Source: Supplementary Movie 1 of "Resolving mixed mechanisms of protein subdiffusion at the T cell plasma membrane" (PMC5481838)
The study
The authors film a short transmembrane protein in live Jurkat E6.1 T cells and track single particles to study how it moves and is organised in the membrane. The protein is the transmembrane domain of HIV gp41, mutated to inhibit cholesterol binding and tagged with PAGFP.

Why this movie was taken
It is the representative example of the raw tracking data. One live cell is spreading on a coverslip coated with αCD3ε antibody, which stimulates the T cell receptor. Bright spots are gp41 particles labelled with an anti-GFP antibody carrying Alexa Fluor 594, a dye that can photobleach; brightness is not a precise count of proteins. Single greyscale panel, TIRF microscopy (within about 100 nm of the coverslip), 561 nm excitation, room temperature. Cells were given about 10 min to spread before filming. Recordings were 5,000 frames at 85 frames per second (59 s); this file has fewer frames, so its real frame interval and duration are uncertain. No clock or scale bar is visible.

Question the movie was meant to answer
How do the individual labelled particles behave over time at the membrane of the cell?

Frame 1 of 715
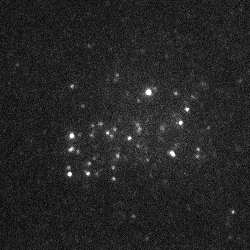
A Jurkat T cell is pressing its lower membrane onto αCD3ε antibody, which engages the T cell receptor complex and, in work on such surfaces, triggers signalling and actin-driven spreading. The tracked protein is little more than a single membrane-spanning helix from HIV gp41 with a PAGFP tag, mutated to inhibit cholesterol binding. So small a protein should mostly report the membrane itself: lipids let it diffuse, while cortical actin, crowding by other proteins, or membrane shape could slow or trap it. It is not partner-free, though: in other Jurkat work the gp41 transmembrane domain associates with the T cell receptor, and a cholesterol-site mutation did not stop this (PMC6021400), so receptors held by the coverslip antibody could also hold it. The tracking will ask whether particles roam freely, stay confined, or switch between the two.

At this moment about fifty labelled particles lie sparsely in the contact membrane, mostly well separated, so many can be followed individually. They gather in a broad central patch that probably marks the cell's footprint; isolated spots far outside it may be antibody stuck to the glass. Particles differ widely in brightness. The brightest could be clusters, but several dyes per antibody, crosslinking by the two-armed antibody, or closeness to the coverslip would also explain them. An elongated bright spot and several close pairs suggest neighbours near the resolution limit. One frame cannot show which particles are mobile.

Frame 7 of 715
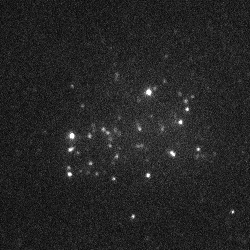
The membrane now shows two kinds of particle behaviour. Most of the brightest particles, including the elongated one and those along one side of the footprint, hold their positions, while many dimmer ones shift, vanish or appear between frames, especially in the central group. The dim particles probably include gp41 helices diffusing freely through the lipid. The static ones could be held by cortical actin, crowding or antibody crosslinking, but antibody stuck to the glass beneath the cell would look the same. Well outside the footprint, one spot stays fixed and another brightens in place, which fits stuck antibody.

A bright central particle barely moves, then disappears abruptly, as expected for bleaching, though a fast jump or a move away from the coverslip is possible. Later, a bright particle stands near the footprint's lower edge, where only a faint one lay before; its identity cannot be linked across the gap. A dim neighbour appears briefly beside the elongated particle, then is gone, with no evidence of binding.

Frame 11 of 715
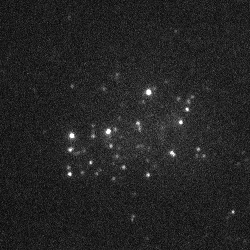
The labelled gp41 particles keep their split between held and changeable, and the interval shows that a vanished signal need not mean a lost or bleached particle. A bright particle at the footprint's lower edge goes dark for at least one frame, then shines again at essentially the same spot. Reversible dye blinking explains this most simply; a brief lift of the membrane from the coverslip or a new particle at that site is possible. This weakens the earlier reading of the central disappearance as bleaching.

At a central site that held only dim signal, a particle is now among the brightest. Recovery of several dyes on a multiply labelled complex could do this, as could arrival of another particle, so it is not evidence of clustering. Meanwhile, a dimmer particle left of it makes small steps across the three frames, probably slow or hindered diffusion, although so short a track cannot show confinement. The elongated particle and the brightest spots stay put.

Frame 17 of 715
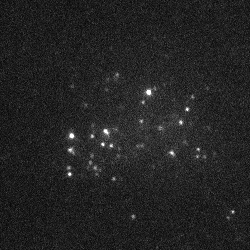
The labelled gp41 particles now show that brightness does not predict mobility. The central particle that had recently become so bright shifts a short way toward the left edge of the footprint, while the brightest particle near the top stays fixed, so the whole cell or stage has not drifted. As the central particle moves it dims and stretches, which favours two or more emitters that had overlapped and are partly separating, although unequal blinking of neighbouring dyes could look similar. Several dim particles, by contrast, hold their sites throughout, so the earlier link between bright and static was too simple.

Just below the central particle, a faint spot brightens nearly in place. Dye recovery or a new arrival fits better than a fragment splitting off. The lower-edge particle that blinked earlier fades in stages, then disappears without travelling, probably by successive dye loss, though the membrane lifting from the coverslip is possible. The elongated particle stays put but its shape varies, consistent with close emitters flickering independently.

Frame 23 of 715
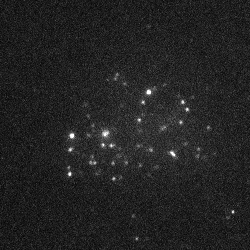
Some labelled gp41 particles creep short distances while neighbours hold their sites, so mobility varies within the same patch of membrane. The dimmer particle left of the bright central one, which earlier stepped right, now edges back left in small steps and then fades. The reversal strengthens the reading of slow or hindered diffusion over steady transport. Near the lower left, one particle of a pair advances steadily toward its stationary partner. They remain resolved, so this is an approach, not evidence of binding.

The bright central particle becomes compact again, wanders back slightly, then broadens into an irregular patch. This corrects the earlier suggestion of a lasting separation: several nearby emitters moving locally or blinking at different times fit better. Focus loss is unlikely, because the particles just below stay sharp.

One of those particles dims and recovers in place, as blinking would produce. On the right, a bright particle appears, vanishes, and is seen again slightly displaced. It may have moved while dark, or another may have arrived.

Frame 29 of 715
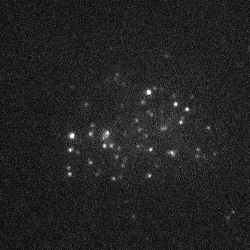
Some labelled gp41 particles keep creeping slowly while others only flicker in place. A particle in the middle of the footprint moves left in small, same-direction steps and then dims, as slow or hindered diffusion would allow, though so short a run does not prove directed transport. The dim particle left of the bright central group recovers almost where it was, so its earlier fade was reversible and its leftward creep has stalled.

On the upper right, a particle fades and disappears, then a bright one appears a short way to its left. It may have moved while dark, or another may have arrived. Below the central group, two close particles blur into one spot, which later dims. Overlap plus loss of one signal explains this as well as binding does.

The bright central patch again resolves into unequal lobes, supporting several emitters. Outside the footprint, a long-lived fixed spot drops to less than half its brightness and a short-lived one disappears, both without travelling, as stuck antibody would when it blinks or bleaches.

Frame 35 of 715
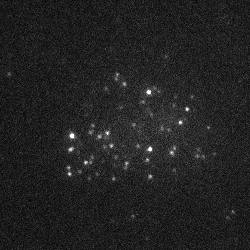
Two bright gp41 spots now come apart, showing that each held several independent emitters. In the bright central group, the dimmer lobe drifts step by step away, down and left, until it is clearly resolved, while its brighter partner stays almost put. This revives the separation I discounted earlier: at least one emitter moves, so blinking alone no longer suffices. The elongated particle becomes ragged, then resolves into two spots without travelling as a whole, which fits unequal flicker, perhaps with small movements.

Near the footprint's lower left, a particle appears beside a stationary one, steps away and brightens. It may have been hidden by overlap, so unbinding is not shown.

Other changes happen in place. The recently arrived upper-right particle drops sharply in brightness, probably by dye loss or blinking, and a lower central one brightens. Just below that one, a new spot appears whose origin cannot be traced. The brightest top and left particles remain fixed.

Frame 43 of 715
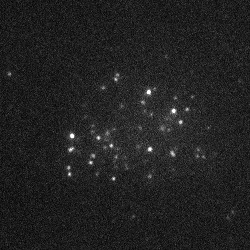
One mobile gp41 emitter now wanders rather than travels away. The dim lobe that left the bright central group edges left, steps back, then ends slightly lower and brighter, with little net displacement. The earlier separation therefore looks like local, hindered motion rather than directed escape, though five samples cannot establish confinement. Its formerly brighter partner dims almost in place, so the two reverse in brightness independently.

On the upper right, a particle abruptly becomes one of the brightest near where only a dim spot lay. It shifts slightly, then settles. Several dyes recovering together or a mobile particle arriving could explain it. Nearby particles dim in place, so refocusing is unlikely.

Near the lower left, the particle that had stepped away fades beside its former neighbour, which brightens. Return and overlap are possible, but so is independent blinking. The lower-edge particle brightens, then dims in place, while the lower central particle stays bright and the brightest top and left particles stay fixed.

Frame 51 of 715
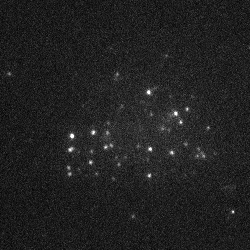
The labelled gp41 particles mix short, hindered wandering with switching in place. The upper-right particle I described as settled is not: it dims, recovers and ends a short step away, closer to a stationary neighbour but still resolved from it. Near the lower left, the upper particle of a close pair edges away from its fixed partner and dims, so being neighbours did not hold them together.

On the left of the footprint, a bright particle drops to a dim spot beside another dim one. The two are then replaced by a single bright spot near the second site, which persists. They may have met, but loss of one dye and recovery of the other explains it as well.

At the lower edge, one particle brightens in place as another fades almost at once. A fixed spot well outside the footprint also flares, dims and flares again; if it is stuck antibody, the dye alone can produce such swings.

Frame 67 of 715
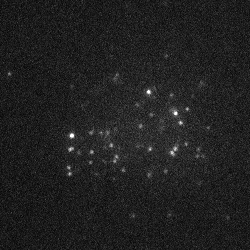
Labelled gp41 particles now show a mobile emitter beside a fixed one. Near the right of the footprint, a previously compact particle becomes elongated, and a brighter spot then stands out just above it. That spot next dims and lies closer to its neighbour, which barely moves. The newcomer may have diffused in or been a hidden emitter that switched on; their approach does not show binding.

On the left, a bright particle weakens, smears toward the centre, and gives way to two dim spots, so several emitters flickering or moving locally fit better than one travelling particle. A central-left pair loses one member while the other holds its site. Just below, dim smears sharpen into two spots, merge into one and resolve again, too changeable to call a cluster.

The lower-edge particle fades out, then returns dimly nearly in place, favouring blinking over permanent bleaching. Outside the footprint, the flaring spot goes abruptly dark. The brightest top and left particles stay fixed, ruling out whole-cell drift.

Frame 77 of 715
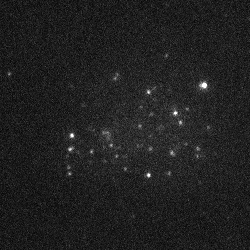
Labelled gp41 material flickers into view at the upper-right margin of the footprint and becomes the brightest signal in the field. A faint spot there goes dark, returns, goes dark again, then gives way to a dim, broad double patch and, one sample later, to a compact, intense spot just beside it. Such a stop-start onset fits several multiply labelled emitters switching or meeting around one site. A heavily labelled aggregate or vesicle settling into the evanescent field is possible too, so clustering is not shown.

On the lower right, the newcomer and its neighbour jostle, then only the fixed partner remains, which argues against lasting capture but could be dye loss. The lower-edge particle brightens strongly almost in place, confirming that its earlier fading was reversible.

The brightest top particle dims without moving, probably losing dye. Beside it a faint emitter stretches into a streak, perhaps fast diffusion within one exposure. Central-left particles blur into an irregular patch, consistent with several overlapping emitters moving or flickering.

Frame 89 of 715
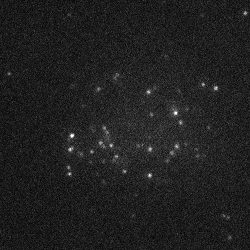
The gp41 signal at the upper-right margin comes apart, showing that this intense spot was several emitters rather than one long-lived object. It splits into two touching lobes as a third spot appears to their right, then a single compact spot remains that drops abruptly to dim almost in place. The third spot stays put. A disassembling aggregate is possible, but arrivals plus dye loss also fit.

On the lower right, the fixed particle again gains a close neighbour, and later a dim third lies below them. The earlier newcomer may only have gone dark, so its disappearance was weak evidence against capture. The central-left patch sharpens into a short chain with spots beneath it, supporting overlapping emitters that move or flicker locally.

The lower-edge particle dims and recovers twice in place, as blinking would. Far outside the footprint, new spots appear and then hold position, probably antibody on the glass.

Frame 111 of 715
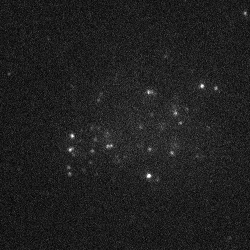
One gp41 particle edges toward another in the central-left group, while the rest of that group breaks up. In small, hesitant steps it closes on a neighbour that stays almost fixed, until the two overlap as a single elongated signal. Hindered diffusion could carry it there; membrane or cortical flow is less likely, because the neighbour is not carried along, and no binding is shown. The chain above them softens into dim haze, probably from dye loss and from emitters moving faster than the exposure can freeze.

At the brightest top particle, the faint companion comes closer, shifts side, overlaps and is resolved again. An emitter wandering locally beside a held one explains this best, although two emitters blinking is possible.

The dimmed upper-right margin particle nearly doubles in brightness within one sample, then swings up and down in place, so its earlier drop was reversible and disassembly is less likely. The lower-edge particle twice dims and rebounds, as blinking would produce. Several particles on the right fade without travelling.

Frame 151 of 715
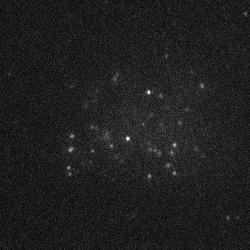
A mobile gp41 emitter travels up to a held particle and overlaps it, without evidence that they bind. From the lower left it advances over several samples on the fixed upper-right particle, until the two merge into one elongated signal. When two spots are resolved again, the second lies on the far side. It may have diffused past, or another emitter may have lit up. The top particle's faint companion likewise overlaps and separates repeatedly, then steps down and right to a clearly wider gap, so its earlier back-and-forth now looks like a temporary stay.

In the middle of the footprint, an intense particle flashes for one sample, goes dark, then returns at the same site and holds it. That false start favours dyes switching on in a held complex over sideways arrival or antibody landing from solution. Outside the cell, a new spot also appears in place and later disappears, so glass-stuck antibody is possible here too.

The central-left pair lasts only briefly: the particle that approached is lost while its partner stays, then dims. The lower-edge particle flashes repeatedly between its peak and about half, nearly in place, before settling near half. To its right, two particles appear and stay close by.

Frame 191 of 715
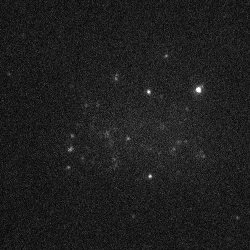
A compact, very intense gp41 signal bursts in at the upper-right margin. The particle at that margin first fades. A bright spot then flashes for two samples a short step down and inward and is gone; later two dim spots lie side by side, and the intense signal switches on where that flash had been. It is displaced from the earlier site, so simple dye recovery there is disfavoured. But because this second place had already lit once, a held, multiply labelled complex switching on fits at least as well as a heavily labelled aggregate or vesicle entering the evanescent field.

The intense central particle dims at exactly its site, as dye loss from a held complex would produce. The lower-edge particle sinks to about a third of its brightness, then shines brightly again, so its earlier dimming was reversible.

The brightest top particle's faint companion has not escaped as I suggested; it shifts back and forth nearby, consistent with hindered local wandering. On the lower right, a close pair blurs into a streak, one spot brightens briefly, then both are lost, so no lasting association is shown.

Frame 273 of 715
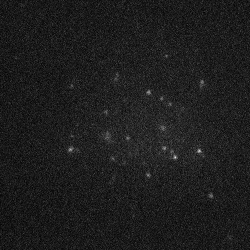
The second burst at the upper-right margin is brief but not fleeting: the intense gp41 signal holds one site for three samples, cuts out between one sample and the next, and leaves the dim signal at the earlier margin site unchanged. So sharp an end, without travel, fits several dyes of a held complex switching off or an aggregate or vesicle leaving the evanescent field. The margin signal later becomes paired.

The brightest top particle loses about two-fifths of its brightness in a single step and stays dimmer at exactly the same site, as bleaching of one or more dyes would produce. The lower-edge particle flashes up and down many times, and its position shifts slightly left and inward. It has shifted back and forth by about as much before, so small local movement or a switch between neighbouring emitters explains it.

The top particle's companion, and another faint spot beyond it, wander locally with little net progress, strengthening the case for hindered diffusion, although identities are uncertain when they fade.

Right of centre, a broad haze grows and persists in one place, perhaps emitters moving quickly within a small area, or a slightly raised vesicle. On the lower right, one particle appears and brightens at a fixed site, while nearby spots come and go without a traceable meeting.

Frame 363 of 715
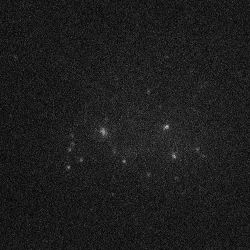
Two broad gp41 signals now behave more like labelled vesicles or aggregates near the membrane than like single diffusing helices. In the central-left region, a diffuse patch brightens, fades and then flares strongly without losing its width. In the later part of the interval it creeps up and to the left while the brightest top particle stays fixed, so the cell and stage are not drifting. Vertical movement in the evanescent field would explain the swings, and cortical flow or transport the creep. Several emitters flickering within one patch could also do it.

Right of centre, the haze I noted earlier slowly dims, and a compact bright particle then appears slightly to its right. A raised vesicle coming closer to the coverslip fits, but so does a separate arrival, and no fusion is shown.

The lower-edge particle fades gradually at its site with only slight shifts. A lower-right particle flickers at one site. The top particle fades in steps without moving, and the upper-right margin signal is lost, probably both by dye loss.

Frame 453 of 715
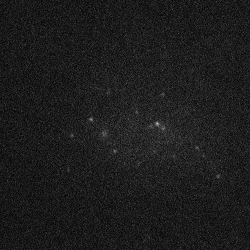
The gp41 signal right of centre now behaves more like several emitters confined to one small membrane area than like a raised vesicle. The compact spot there softens into haze, resolves into two touching lobes, blurs again, then gains a bright neighbour on its left. Fast local diffusion or independent blinking fits, and this weakens my vesicle reading.

The central-left patch brightens further as its upward-left creep slows, then dims sharply without losing its width and slips back toward where it had been. Sustained transport therefore looks less likely; dye loss, retreat from the evanescent field or emitters switching within the patch could explain it.

The upper-right margin, almost dark at first, fires a train of intense flashes, each lasting one to three samples and appearing at several places a short step apart. Repetition like this fits a few heavily labelled objects moving in and out of view, or held complexes switching, better than a single visitor. On the lower right, close neighbours come and go around a held particle, which then nearly vanishes, so no lasting association is shown. In the upper footprint, a dim particle wanders slowly down and right. Farther out, a new spot holds its site, possibly antibody on glass. Several particles fade in place, consistent with progressive bleaching.

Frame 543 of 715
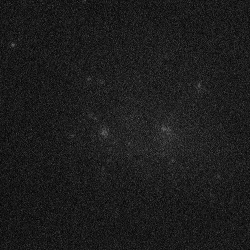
The gp41 signals that flare now also shift and change shape, which suggests groups of emitters near the membrane, not single helices. The central-left patch briefly stretches into a diagonal streak, gathers again, brightens into a compact spot displaced down and left, and slides back as it dims. Its previous flare lay up and left instead, so there is no single direction of transport. A vesicle or aggregate moving within a small area would fit, as would different emitters lighting up in turn.

At the upper-right margin, a dim spot appears and stays. Beside it, far brighter signals switch on and off repeatedly, most within a sample or two, at a few places a short step apart, sometimes two at once. The dim spot hardly changes through these flashes, so a membrane fold lifting and settling, or refocusing, is a poor explanation. Heavily labelled objects coming and going, or held multi-dye complexes switching, fit better.

Right of centre, resolved emitters blur back into haze without leaving, supporting local confinement. A lower-right particle holds its site as it fades, ruling out drift and fitting dye loss. Far outside the cell, a spot flickers in place, probably stuck antibody.

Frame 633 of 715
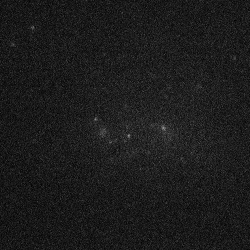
The labelled gp41 particles keep returning to particular membrane sites, although one clearly travels. In the upper footprint, a particle first seen flickering in one area moves down and right in small steps, passing close to where the brightest top particle had been, and then lingers in the small area where that particle's companion used to wander, before it is lost. This shows lateral movement that slows or stalls, as hindered diffusion would; what holds it there is not visible. Right of centre, the signal cycles between diffuse haze and a compact bright spot without leaving, as a few emitters moving quickly within a small area, or blinking independently, would do.

Between this spot and the central-left patch, a bright particle emerges beside a dimmer one, edges upward, drifts back and goes dark. The dimmer partner brightens meanwhile, and then the first returns close by and steps upward again. Independent blinking fits, but so does an emitter shuttling between two nearby places. Above the patch, another particle steps down and right, then stays.

The central-left patch gradually dims in place. At the upper-right margin, a dim spot holds its site through only weak, brief flashes, then nearly vanishes. Outside the cell, a new fixed spot fits antibody on the glass.

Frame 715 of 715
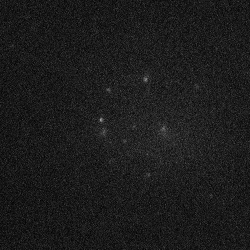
The labelled gp41 particles end the movie still mixing local wandering with switching at favoured sites. The particle above the central-left patch steps up, right, back and down, then brightens slightly to the right, while the patch holds its place, so hindered diffusion within a small area fits better than lasting capture there.

Of the pair between the patch and the right-of-centre signal, the brighter member goes dark while its dim partner stays visible in a faint row of spots. It returns slightly to the right, both drop out for one sample, and it then works back to its earlier place. Independent blinking of emitters that also move a little explains this without any lift of the membrane. Later only a dim spot remains at the lower partner's site. The right-of-centre signal slowly dims without leaving.

In the upper footprint, faint signals give way to a particle that fades, brightens and shifts back and forth over a short distance, while two others appear nearby and hold their sites. Outside the cell, a fixed spot fades as stuck antibody would bleach. Overall, many particles are mobile yet hindered, but the movie cannot say whether actin, crowding, receptor contact or antibody crosslinking restrains them.

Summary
A Jurkat T cell presses its membrane onto αCD3ε antibody. In it float gp41 helices, which should mainly report how lipids, cortical actin and crowding control lateral movement, though this transmembrane domain can also associate with the T cell receptor in other work (PMC6021400). Times are frame numbers, because the true interval is uncertain.

At frame 1, about 50 particles mark the contact area. Some hold their sites from the start, including the brightest top and left particles; others creep, wander, flicker or vanish. Through frames 7–67, close neighbours separate, overlap and swap brightness, so many bright spots contain several emitters. From frame 77, intense signals repeatedly burst at the upper-right margin. By frame 273 about half the particles remain, and patches at central-left and right of centre become prominent, flaring and changing shape with little net travel. From about frame 543 to the end only some ten spots are visible at a time, most of them dim.

The decline fits bleaching: the top particle loses brightness partly in discrete steps at one fixed site. Detachment or retreat from the coverslip could contribute elsewhere. The footprint does not obviously enlarge or contract.

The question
Largely, for the slower particles. Behaviour is heterogeneous: of the traceable particles in the footprint, a little under half stay at one site and over a third clearly move, while almost all spots outside it stay put and none clearly moves. Movement is therefore a property of the cell membrane, and the fixed top particle excludes whole-cell drift. The mobile particles spread only about fivefold in mean squared displacement over a tenfold longer lag, where free diffusion would give tenfold, and their steps tend to reverse; they show no clear net flow toward the centre. This fits hindered diffusion, as seen for channels confined by cortical actin in other cells (PMC5500227). Neighbours often meet and part, for example when a particle overlaps the fixed upper-right one in frames 113–143, but no lasting binding is demonstrated.

Blinking, multiple dyes and antibody crosslinking limit every track, and static particles could be antibody on glass. Linking misses the fastest particles and can join neighbours, which would also make spreading look slower and reversing. The interval is unknown, so there is no diffusion coefficient, and there is no comparison with another protein or an actin inhibitor.

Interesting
First, two sites recur. Central-left signal is present, though often dim, almost throughout, and flares near frames 349, 397 and 510, shifting in different directions and returning. The right-of-centre site glows early, is nearly dark from about 65 to 205, then returns in the same place and lasts to the end. They may be membrane pockets, confinement zones or vesicles. Confidence that the sites recur is high; in the cause, low. Imaging them with actin and endocytic markers, and with a monovalent label, would help.

Second, the upper-right margin flashes at frames 77–85, 173, 191–195, 365–399, 427 and 497–537, then only weakly. Flashes often start or stop between samples, at several places a short step apart, and a dim neighbour hardly changes during the last train. That argues against a moving membrane fold and leaves heavily labelled objects coming and going, or multi-dye complexes switching. I am confident of the recurrence, not of the mechanism. Full-rate film with a membrane dye and pH-sensitive tag would help separate these.

Third, particles revisit one small area of the upper footprint. The top particle's companion wanders into it and stays around it between about frames 133 and 321, another particle drifts there in frames 413–465, and a third travels in and lingers in frames 571–613. A local barrier or binding site could cause this, but chance is possible, and confidence in a cause is low. Tracking many more particles over an actin label would test it.

